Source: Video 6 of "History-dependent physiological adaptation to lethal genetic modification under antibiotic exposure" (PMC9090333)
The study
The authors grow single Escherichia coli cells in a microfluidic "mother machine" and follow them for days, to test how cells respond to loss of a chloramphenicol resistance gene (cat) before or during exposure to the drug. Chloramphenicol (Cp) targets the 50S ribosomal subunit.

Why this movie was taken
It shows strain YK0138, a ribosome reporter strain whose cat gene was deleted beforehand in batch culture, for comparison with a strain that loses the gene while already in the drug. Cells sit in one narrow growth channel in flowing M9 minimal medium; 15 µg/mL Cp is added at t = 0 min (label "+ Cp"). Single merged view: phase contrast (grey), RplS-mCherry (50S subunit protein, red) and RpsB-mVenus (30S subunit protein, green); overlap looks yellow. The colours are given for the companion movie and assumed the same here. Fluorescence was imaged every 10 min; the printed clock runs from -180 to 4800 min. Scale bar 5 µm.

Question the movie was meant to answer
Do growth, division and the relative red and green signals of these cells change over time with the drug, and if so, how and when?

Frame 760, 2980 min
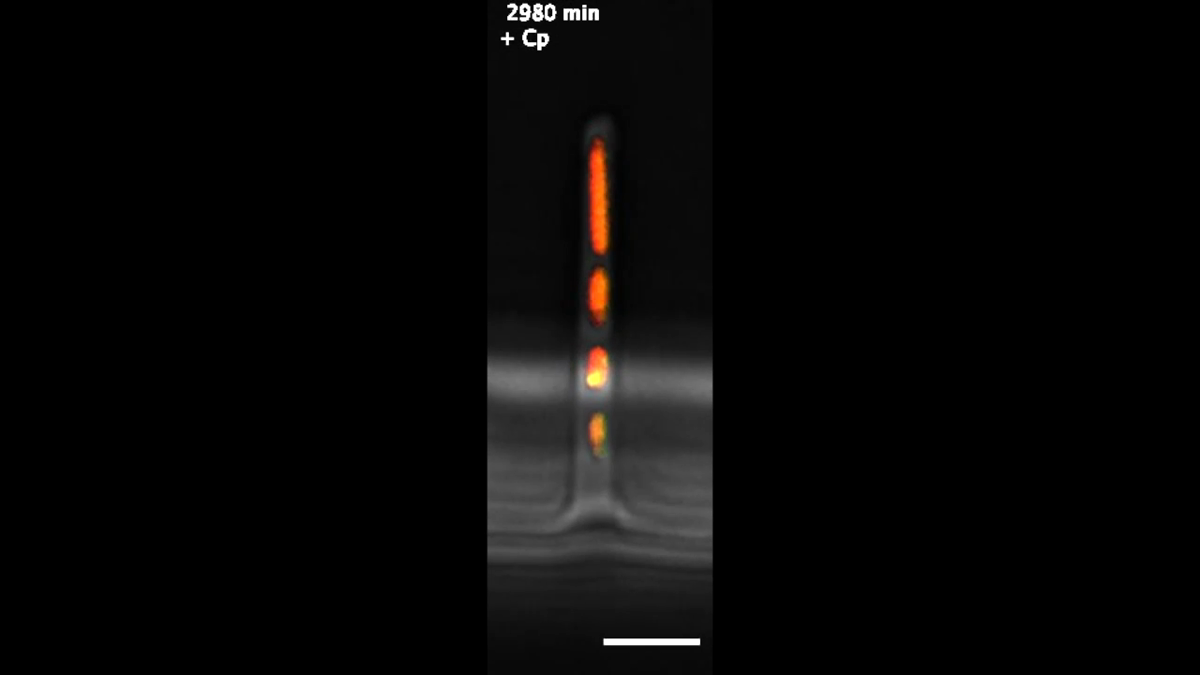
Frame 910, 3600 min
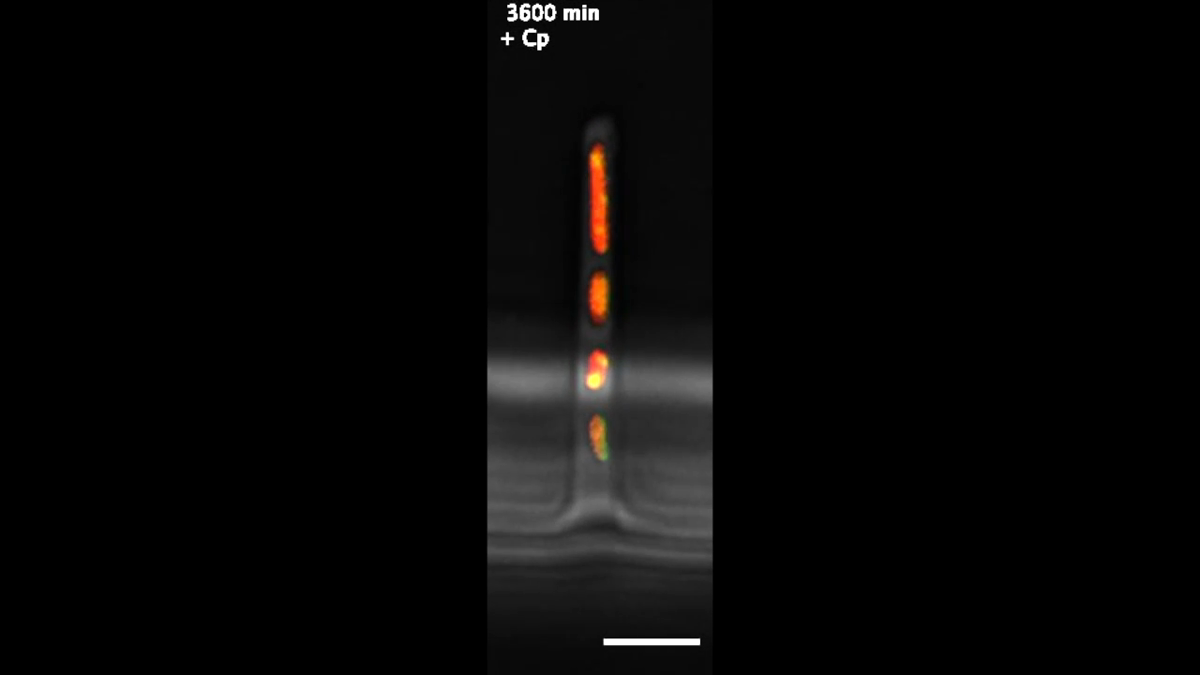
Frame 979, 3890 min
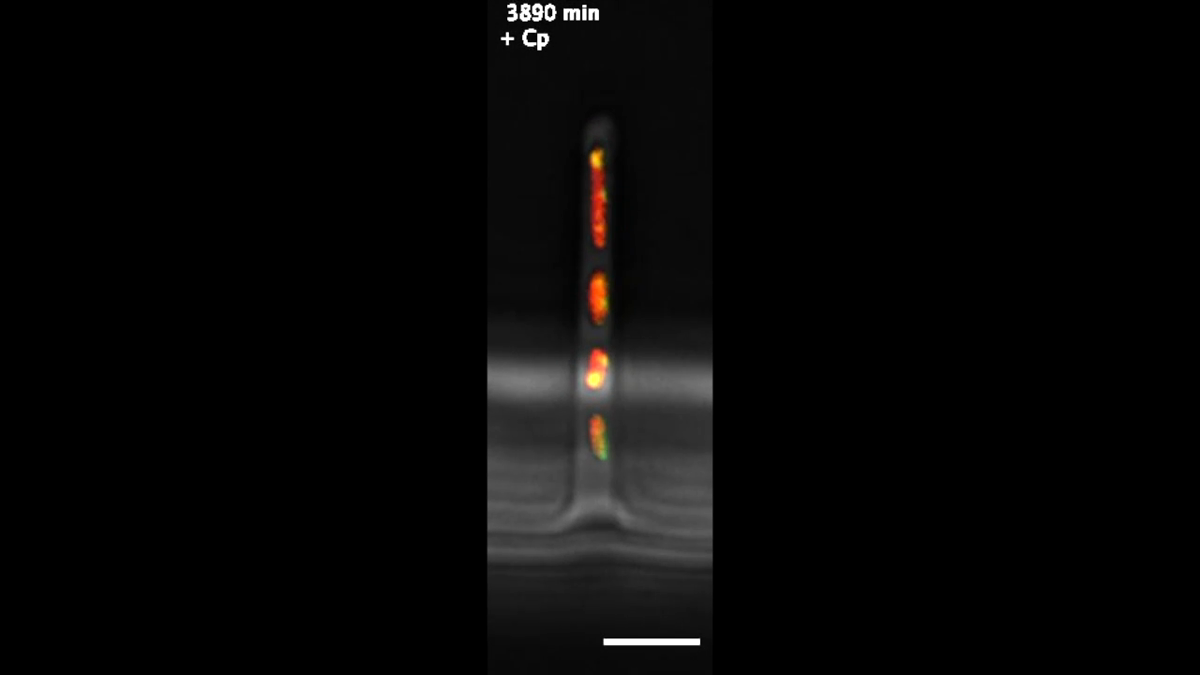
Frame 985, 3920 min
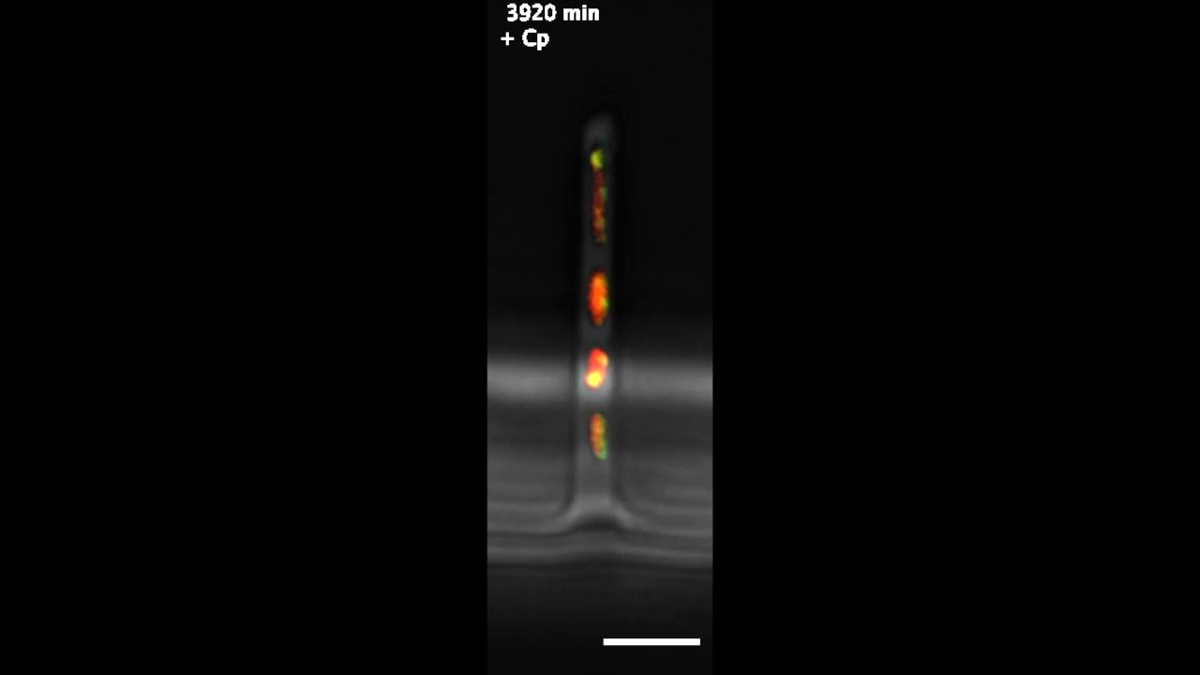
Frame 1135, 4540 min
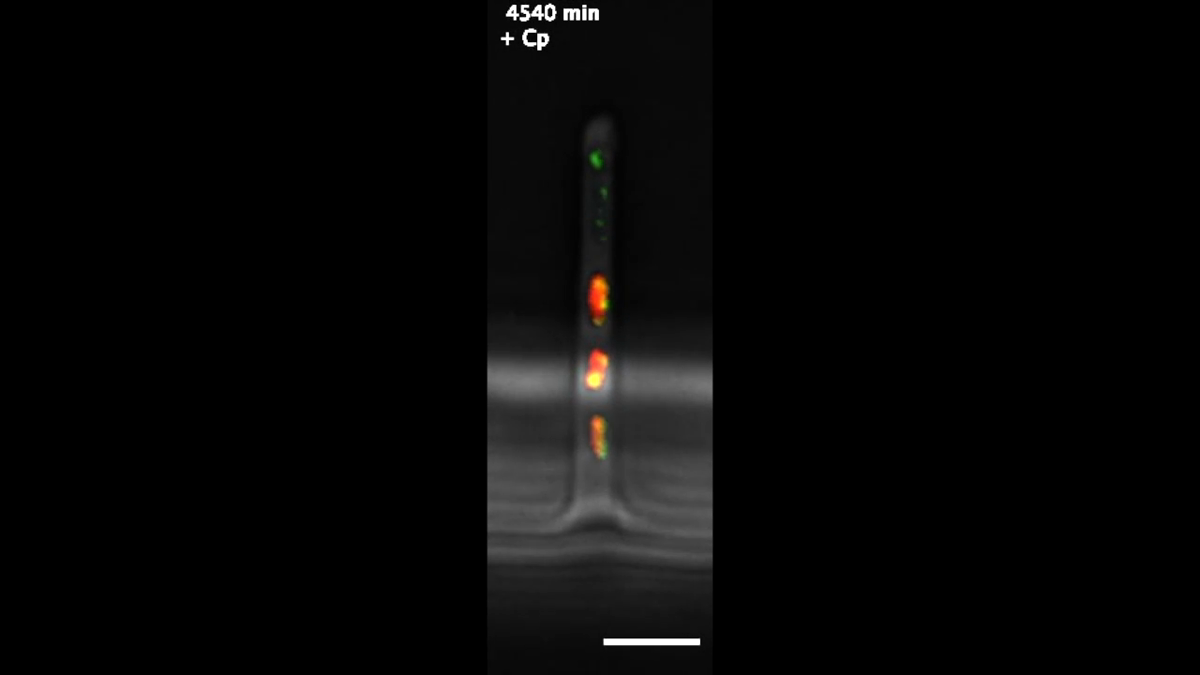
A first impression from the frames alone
An mVenus-rich patch forms at the mother's old pole hours before she fails. Seen: the pole tapers and dims from about 2670 min. A compact mVenus-rich patch then appears by about 3400 min, is clear at 3600 and sharpens by 3800, before the body dims near 3880. Notes measured an mVenus rise of about 80% in the patch while the body's mVenus fell slightly, so simple mCherry loss does not explain it. Established: aggregates commonly gather at old poles in E. coli, and new synthesis should be strongly blocked here. Inference: existing RpsB-mVenus, or free mVenus cleaved from it, becomes clustered at the pole, possibly as ribosomes are dismantled. It could be an early sign of impending death. Autofluorescence of damaged material is the main rival.

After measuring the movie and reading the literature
Ribosome tag clumps up in chloramphenicol-stalled cells
In one channel of bacteria stalled for days by chloramphenicol, green signal from the tagged small-subunit ribosome protein became concentrated in spots in three of four cells; one cell did this at its closed-end pole about ten hours before it emptied, but the other two kept their spots without emptying, so the spot is not shown to warn of death.

What could not be tested comes first: there is no untagged strain, aggregate marker, swapped tag or larger set of mothers here, so the cause of the patch and its link to death are untested. The counts are one channel, four cells, one failure.

The patch itself is real in the one mother. Green crops show an even cell until about frame 821, then a spot at the closed-end pole that sharpens through frame 971. Patch/body green leaves its baseline (0.89±0.06) at about 3265 min and reaches 2.13 at 3800; the opposite pole never does. Her body begins to empty at about 3865 min, ten hours later.

The green looks moved rather than made. The pole gains 12.7k units, the rest loses 22k, and the total falls 8%. Loss and gain do not match exactly, so separate fading plus new autofluorescence is not excluded. mCherry loss alone cannot explain a 90% rise in green. The red core is saturated; in the unsaturated rim, red/green halves in the patch and rises in the body. The patch also holds some mCherry, though less than mVenus. On emptying, the pole box loses 29% of its green, so part of it was mobile, yet a spot and a few smaller ones remain to the end.

The warning-of-death idea is not supported. Clear spots form in three of four cells. The third cell's appears by about 2100-2350 min and the second's from about 3800 min (a modest ratio of 1.3-1.5); neither empties by 4800. One of three spotted cells failed. The third cell's spot does not grow greener after 2700 min, and its green is clipped. Not all spots are polar.

Video 5, the only other movie with these tags, shows no comparable lasting patch by eye, but its noise prevents a firm negative. Videos 2-4 lack mVenus.

In the parts read, the paper gives only whole-cell intensities and ratios; the five supplements to Fig 5 were judged by caption. The nearest opened work finds translation proteins enriched in aggregates of starved E. coli; another finds S2 persisting free while 30S decays, but L19 persists as well, so it does not predict this. I found no print report of S2 clumping more than L19 under chloramphenicol in a few searches. I rate it a real, probably ordinary aggregation, seen in three cells, with tag clustering and autofluorescence still open.

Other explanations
(1) Autofluorescence of damaged material, ~20%. For: after failure the spot is almost purely green; no untagged control; body loss and patch gain need not be linked. Against: no net green gain, patch dims steadily after failure. Not excluded. (2) mCherry loss alone: rejected for onset since green itself rises ~90%; it can explain the pure green colour after 3920 min, as patch red falls 140 to 62. (3) Tag-driven clustering (mVenus) rather than native S2: a sub-case of aggregation, about half of its 65%; cannot be separated here. (4) Cytoplasm shrinkage or crowding, ~12%. For: the mother shortens from 123 to 110 px (frames 601-971) and the patch holds some mCherry too. Against: rim R/G halves locally and the opposite pole does not brighten. (5) Display, merge, drift or focus artefact, ~3%: cells differ in onset within the same frames.

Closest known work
Nearest: PMC8406143 (opened in passages): starved E. coli progressively build protein aggregates, translation proteins most enriched, tied to dormancy. Same: non-growing cells, translation-related proteins clumping, cells with aggregates not necessarily dead. Left as new here: a days-long live view under chloramphenicol, of S2 and L19 labels in the same cell, with S2 label the more concentrated, in 3 cells of one channel. PMC9601097 (opened): 30S decays faster than 50S, free uS2 and bL19 persist; bulk, no localisation. PMC11575346 (opened): TisB toxin and ATP loss give IbpA foci; other trigger and marker. PMC13622061 (opened): RpsB-fluorescent fusions misreport ribosome content in chloramphenicol; brightness, not foci, and it notes that fluorescent proteins can cause apparent localisation. Abstract openings only: PMC3636022, PMC4123723 (poles collect aggregates), PMC11578582 (ribosomes denser at the NEW pole in growing cells), PMC4488752 (chloramphenicol compacts nucleoids).

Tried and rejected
Early warning of death: 2 of 3 spotted cells did not fail. New mVenus synthesis: not needed, total falls 8%. Patch-core red/green: unusable, red saturated; rim used. Third cell's automatic onset (2698 min): unreliable (short noisy baseline, green clipped at its focus from ~2350 min, sits on the bright phase stripe); read by eye between frames 551 and 611. Fourth cell: weak late spots, a shift of the whole cell near 3230 min, peak/body 1.7-1.9 later, so not counted. Blue-channel look for a dense body: hidden by compression noise. Video 5 centreline max/median 1.1-2.0 overlaps noise: not a quantitative negative.

